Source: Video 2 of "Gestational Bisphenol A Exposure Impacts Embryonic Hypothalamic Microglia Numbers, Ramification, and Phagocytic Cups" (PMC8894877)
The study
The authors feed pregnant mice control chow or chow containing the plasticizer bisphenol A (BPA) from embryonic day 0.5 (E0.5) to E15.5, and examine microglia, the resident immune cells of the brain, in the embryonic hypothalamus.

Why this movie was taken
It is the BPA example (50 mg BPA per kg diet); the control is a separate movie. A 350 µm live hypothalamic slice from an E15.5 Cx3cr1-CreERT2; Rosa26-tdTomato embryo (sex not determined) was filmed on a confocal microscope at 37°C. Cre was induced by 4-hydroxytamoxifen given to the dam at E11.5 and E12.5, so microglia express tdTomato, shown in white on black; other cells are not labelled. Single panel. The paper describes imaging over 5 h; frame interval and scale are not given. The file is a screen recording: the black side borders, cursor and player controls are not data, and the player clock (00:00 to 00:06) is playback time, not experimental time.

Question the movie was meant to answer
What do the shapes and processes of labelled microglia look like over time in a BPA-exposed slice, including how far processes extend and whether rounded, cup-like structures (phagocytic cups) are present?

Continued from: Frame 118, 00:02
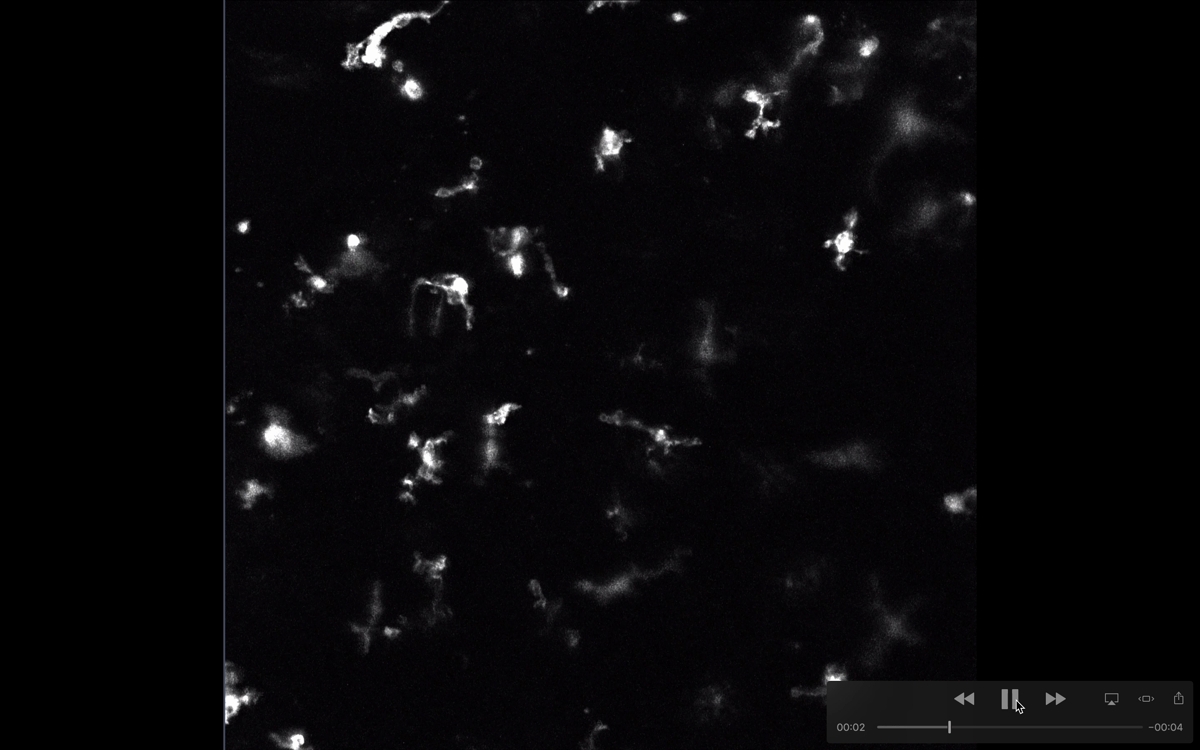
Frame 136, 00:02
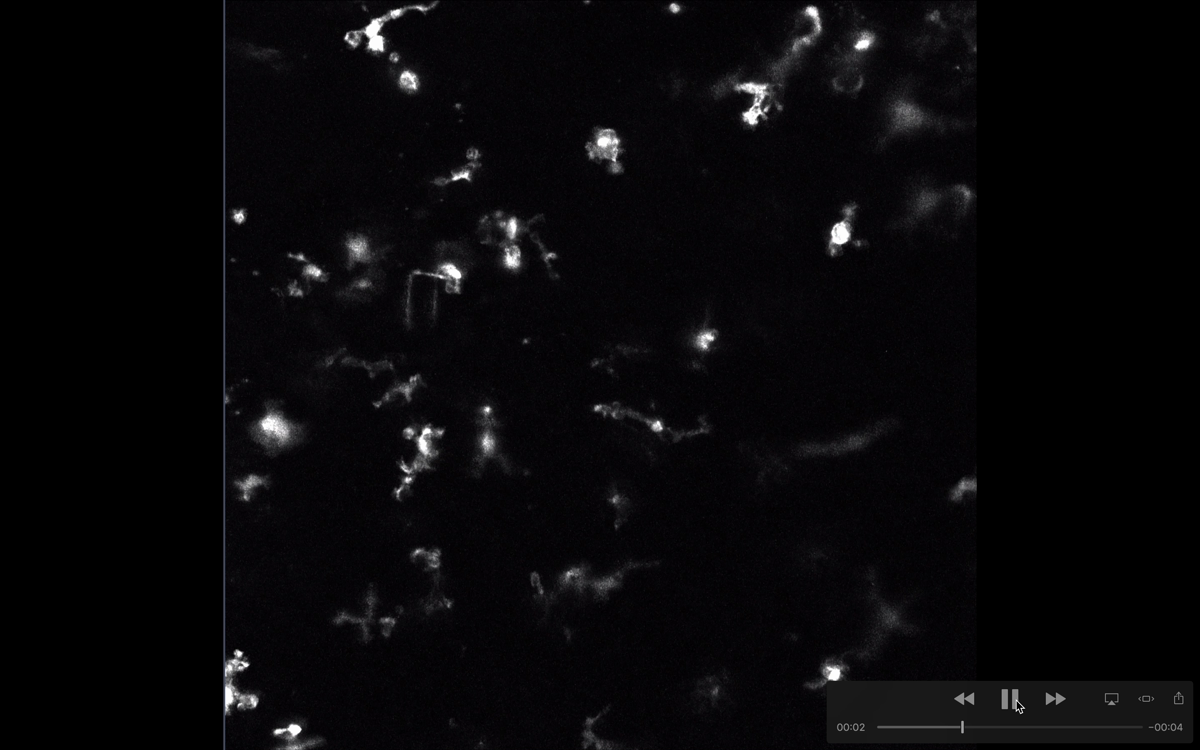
The microglia keep trading reach for compact bodies while two candidate vesicles last. The stalked ring above the paired-strand cell keeps its round outline throughout, although a bright strand comes to divide its dark centre. The ring against the paired-strand cell's body has lasted longer still and remains. Such persistence favours a phagosome or stable cup over a passing fold, although a vacuole or vacuole-like swelling still fits without labelled cargo.

Other loops turn over. A small cell below the paired-strand cell rounds its tip into a ring, then reopens it into an irregular process. A faint cup-like curve reappears beside the top-right group, while the elongated cell's rear foot curls into a loop.

The paired-strand cell withdraws its thick hooked process toward its body yet keeps two fine descending strands, so retraction is controlled branch by branch, probably through local actin and adhesion. A hazy upright cell in mid-slice abruptly condenses into a bright body, perhaps by contracting, though tilting or movement into focus could contribute. Meanwhile the beaded cell extends one arm, and the cell that moved away from it lengthens into a hazy band.

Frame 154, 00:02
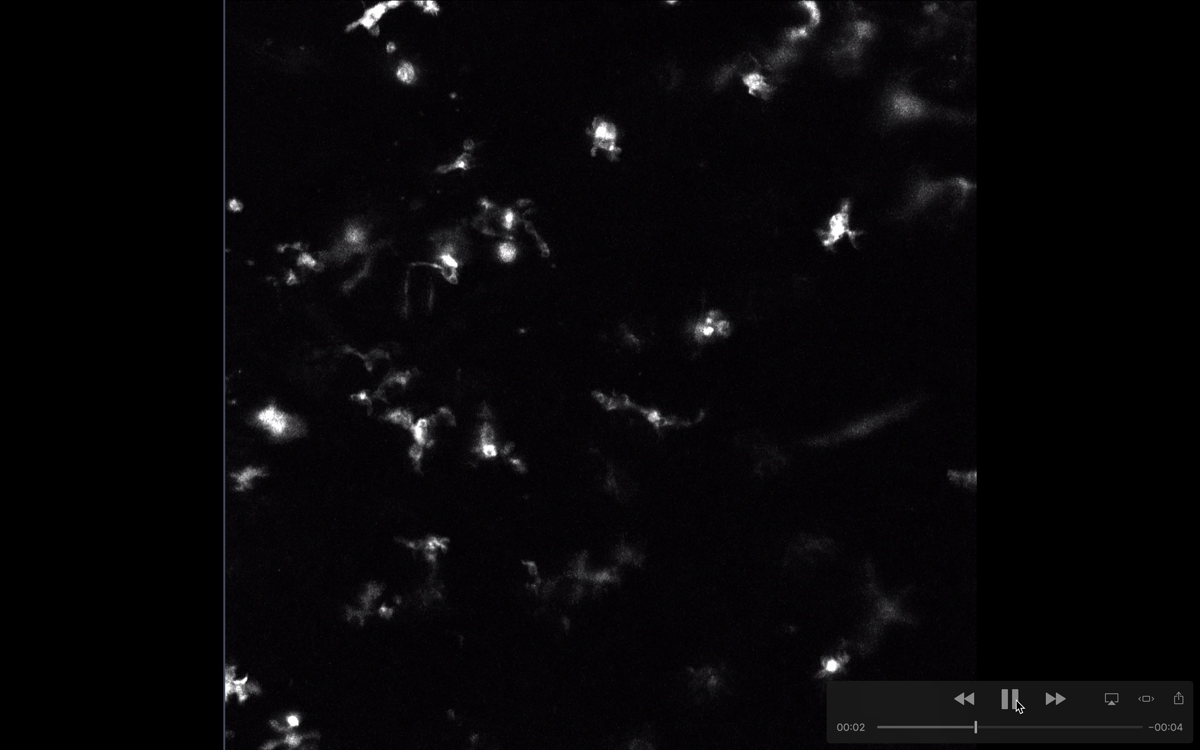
The microglia keep changing shape within a small territory, and arms collapse about as readily as they form. The central compact cell spreads two short feet, drops one while raising a thin spike, then resorbs the spike and gathers into a stubby body. Such rapid switching suggests competing actin-driven protrusions, none of which stabilises. The compact cell below the top-right group goes from rounded to star-shaped, and the upright cell's bright tip disappears as its base brightens and extends a side foot, perhaps a reversal of polarity.

The elongated cell's looped rear foot branches, then collapses into a compact end while slice drift carries this cell out of view, and the faint curve beside the top-right group is lost, so neither shows completed engulfment. The stalked ring briefly becomes two adjoining rings, then returns to one smaller, less distinct ring. That could be a compacting phagosome, a shrinking vacuole, a refolding tip or a change of focus. The recently condensed mid-slice cell opens into lobes with dark pockets. A small cross-shaped cell low in the slice loses its clear arms, whereas the paired-strand cell keeps both fine strands.

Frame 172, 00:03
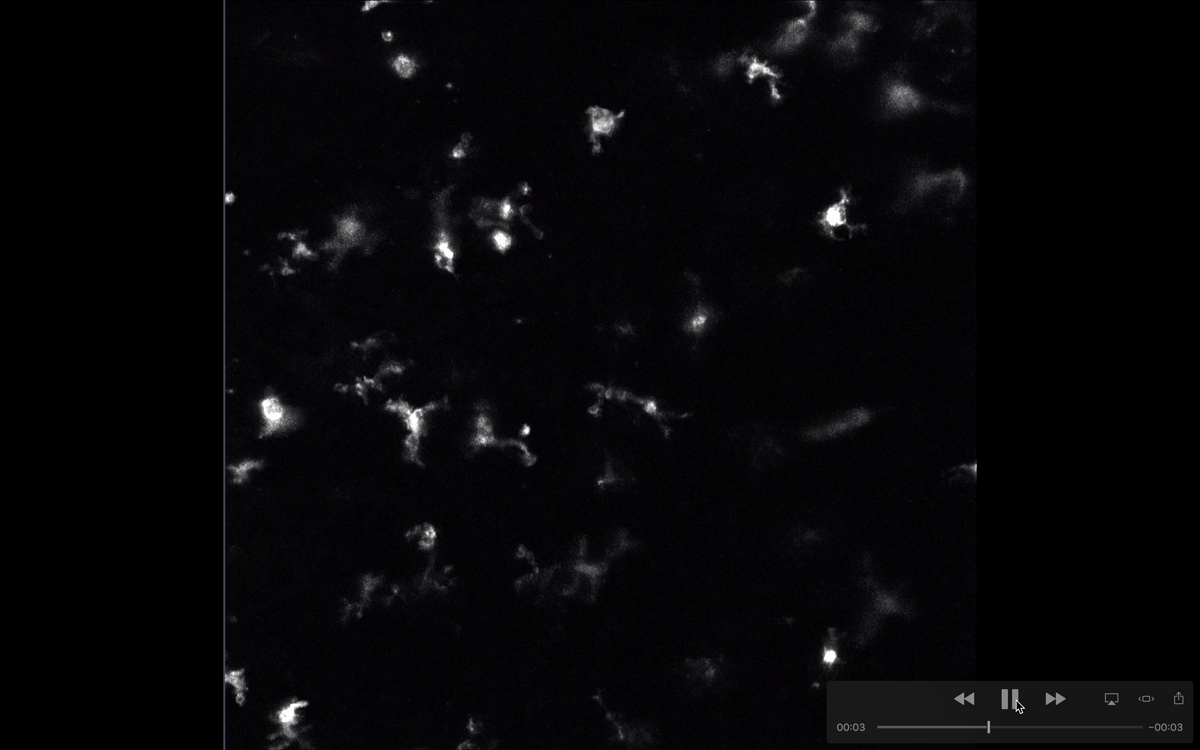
The microglia keep redirecting rather than holding their reach. The paired-strand cell loses one fine descending strand, folds the other into a short hook, then withdraws that too, while a hazy column appears on its opposite side. This looks like a polarity reversal, perhaps with actin-driven growth shifting to the other pole, though the column may partly be tilting into focus. The strands' earlier persistence was therefore temporary.

The lobed mid-slice cell condenses into bright knobs, then one body with a side bead, and finally dims as the bead disappears; contraction or a focus change could explain this. The central compact cell pushes out a foot, shortens it and raises a small horn. The upright cell lengthens its side foot into a curved arm, and the hazy band beyond the beaded cell shortens.

The stalked ring is still present but small, its cell having withdrawn its side tail. Below the upright cell, a small cell curls into a new ring, another candidate cup without identifiable cargo.

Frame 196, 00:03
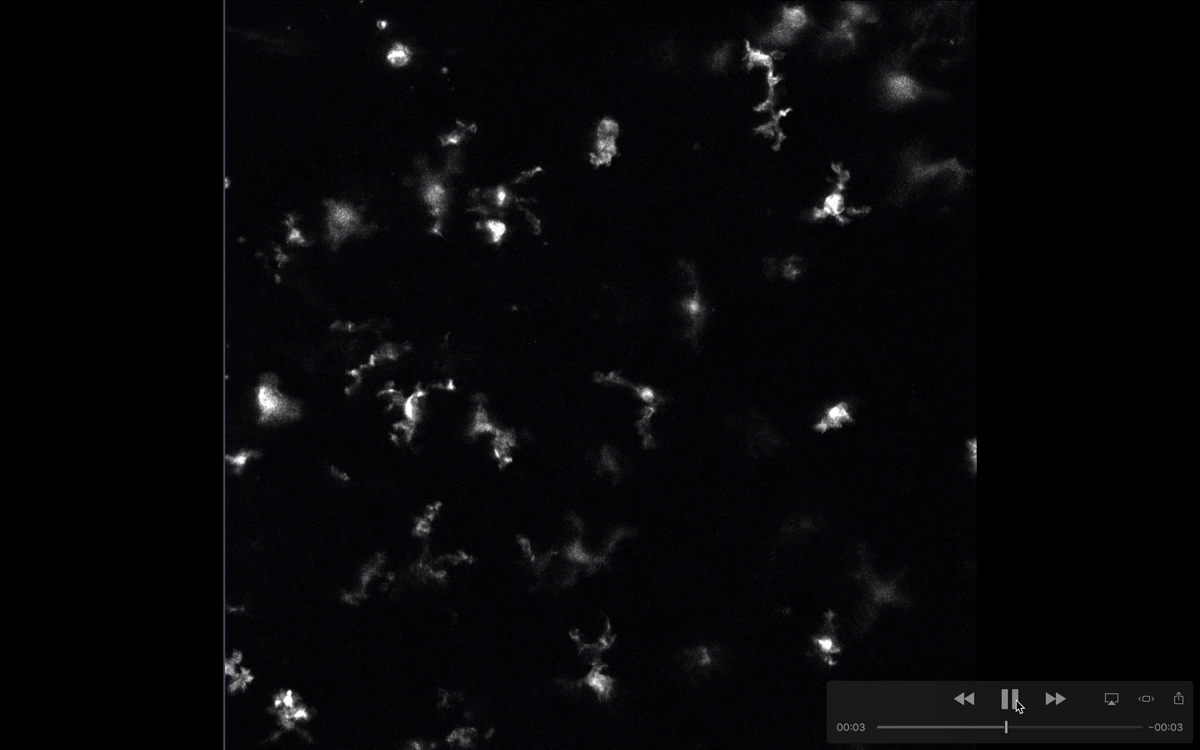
The balance tips back toward reach, and the interval's two main candidate cups are lost. The stalked ring opens into an irregular, branched process, so its earlier persistence now fits a slow-moving exploratory tip as well as a phagosome. The ring below the upright cell likewise shrinks and unfolds into a lobed strand. Neither shows engulfment completed.

Meanwhile, the branched cell of the top-right group, compact since 00:02, drives a short leg out into a long, knobbly process with a forked end, probably by sustained actin assembly at its tip. The beaded cell replaces its outward twig with a descending arm. The upright cell withdraws its curved arm before forming a lobed foot.

The paired-strand cell's brightness moves from its lower tip into the former hazy column, supporting a polarity reversal, though tilt remains possible. The central compact cell resorbs its protrusions, rounds, then elongates into lobes. The hazy band, formed by the cell that moved away from the beaded cell, condenses abruptly into a compact body, through contraction or a focus change.

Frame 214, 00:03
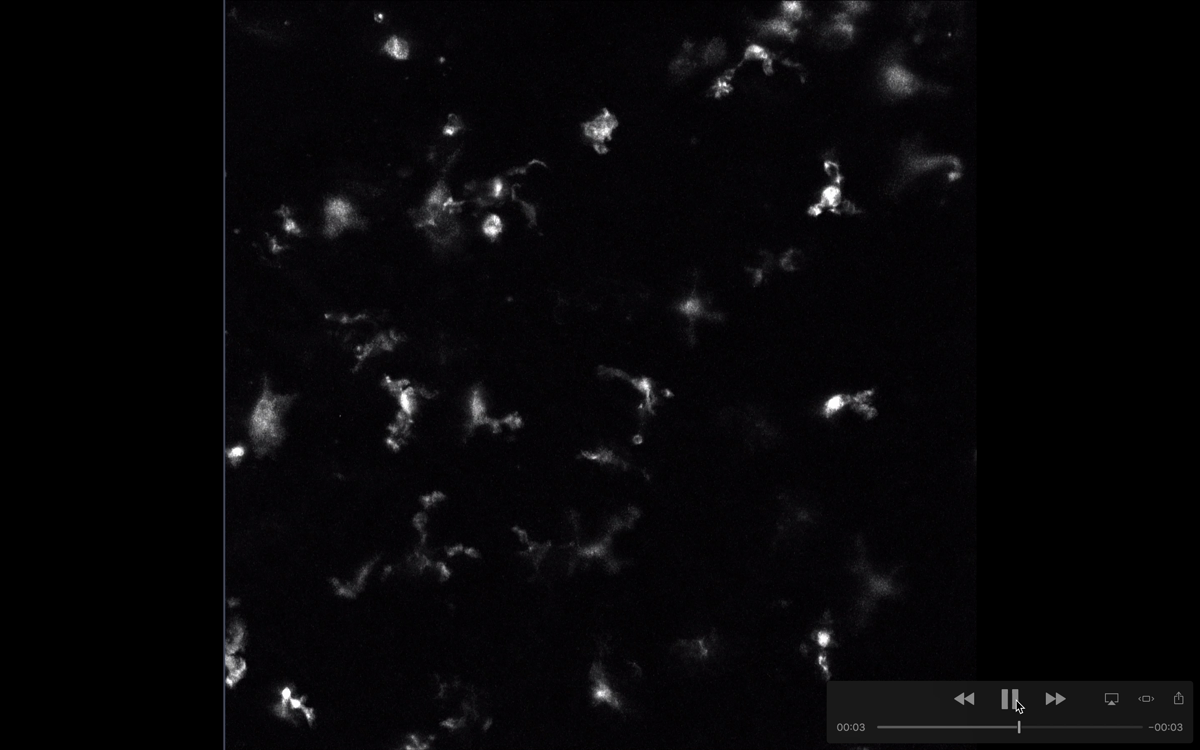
The microglia again convert long reach into short or redirected processes, while cup-like tips form and vanish quickly. The branched cell at top right shortens its long, knobbly process and spreads into an arch with arms in new directions, so that extension was a probe rather than a stable branch. Near the slice's lower edge, another cell curls its forked arm into an open hook on a stalk, holds it briefly, then withdraws it into a tapered body. Farther up, the upright cell forms a bright crescent at its tip, but this soon collapses, leaving a side foot. Both shapes fit a cup that failed to close, or an exploring curl.

New candidates appear as these are lost. The beaded cell thins its descending process to a strand ending in a tiny ring, and a star-shaped cell below the top-right group closes its upper process into a loop. Neither contains identifiable cargo. Meanwhile, the compact cell that earlier moved away from the beaded cell extends a forked arm, probably through renewed local actin assembly.

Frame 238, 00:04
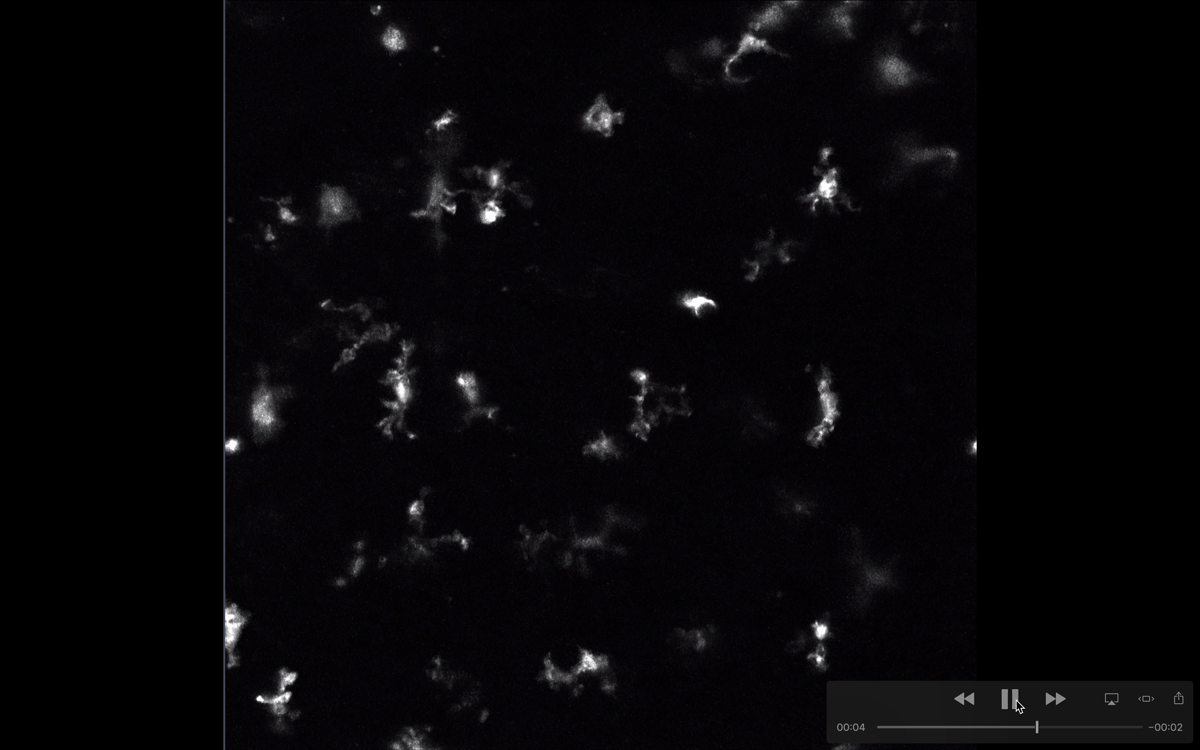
The microglia switch from holding loops to re-aiming whole cells, and the two newest candidate cups are lost. The beaded cell absorbs its tiny ring as the thin strand thickens into a beaded arm with lacy side branches. The star-shaped cell collapses its upper loop into a lobed tip and sprouts feet around its base. Both losses favour exploring curls over completed engulfment.

A stronger candidate replaces them: the hazy, cross-armed cell at mid-slice loses its arms, becomes compact and bright, bulges a thin-walled, round chamber with a dim centre from one side, then opens it into a sharp crescent. This could be a cup around unlabelled cargo, or a bleb or folding edge; movement into focus probably contributes to the brightening.

Elsewhere, the compact cell to the right resorbs its forked arm, briefly extends several prongs, then elongates roughly perpendicular to its former axis, probably as actin assembly and contraction shift to new poles. The tapered cell near the lower edge spreads several arms, while the branched cell at top right ends with a wide, open hook.

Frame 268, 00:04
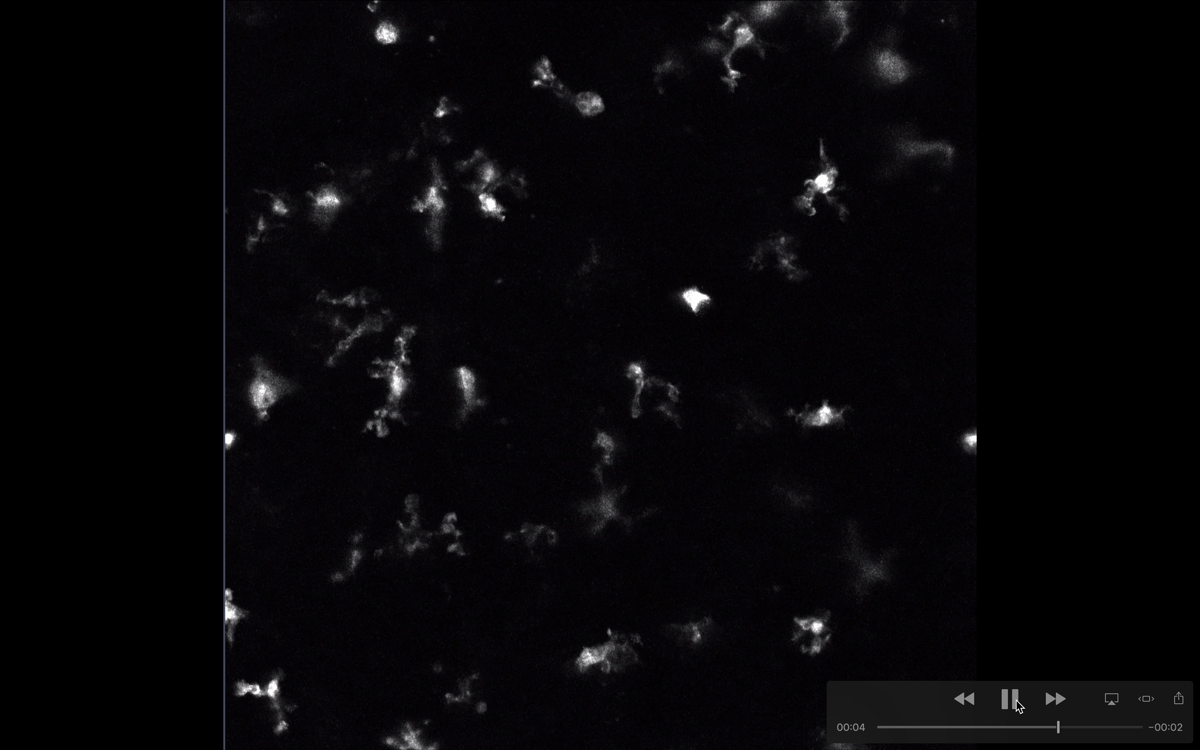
The microglia again re-aim whole cells, most strikingly the central compact cell. Its body rounds up, stretches into a capsule with dark pockets, then sends out an arm, ending as a round, dark-centred body joined by a narrow neck to a lobed tip. Actin-driven extension probably opposes contraction at the rear; the unequal ends argue against division, though no nuclear marker can exclude it. The round end could hold a phagosome or vacuoles.

The mid-slice crescent flattens into an angular, notched body without its round chamber, so a bleb or folding edge now seems as likely as a cup. Near the lower edge, a cell curls one arm into a wide hook while another arm closes into a broad, thin-walled loop. The hook goes first; the loop lasts a few images, then gathers into a ragged mass, favouring exploration or failed capture. The branched cell at top right also curls an arm almost into a ring, then straightens it.

The compact cell to the right shortens, rounds and re-extends crosswise, a second change of axis. Below mid-slice, one cell drops a thin process onto the hazy, formerly broad-forked cell, which could be contact or overlap in depth.

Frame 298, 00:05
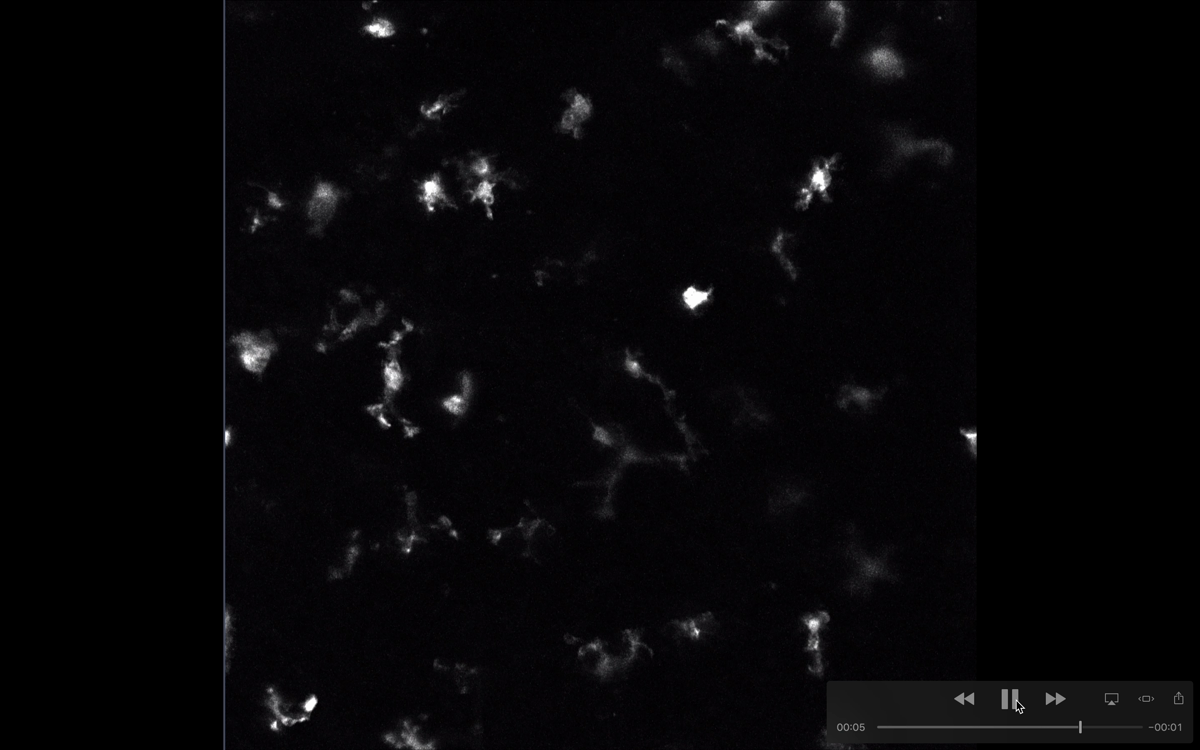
The microglia now favour long reach again, clearest at mid-slice, where the beaded cell straightens its arched process into a long, thin arm, probably by sustained actin assembly at the tip. The formerly broad-forked cell below gathers into a column, moves up beside the cell that had touched it, then branches, and its side arm meets the beaded cell's tip, perhaps as contact or as overlap in depth. The two lower cells now look joined, but they were clearly separate before, so this is probably apposition or overlap.

The necked central compact cell draws its two ends together, sprouts short spikes and settles as one lumpy body. That weakens division further, and its dark-centred round end is not kept.

Near the lower edge, the ragged cell extends an arm, curls into a rounded, dark-centred cup, then opens into a wide crescent with two horns, again without visible cargo. At the far left, a cell body shifts while trailing a thin tail that it then withdraws, suggesting limited translocation with rear retraction. The compact cell to the right dims and spreads, probably leaving focus.

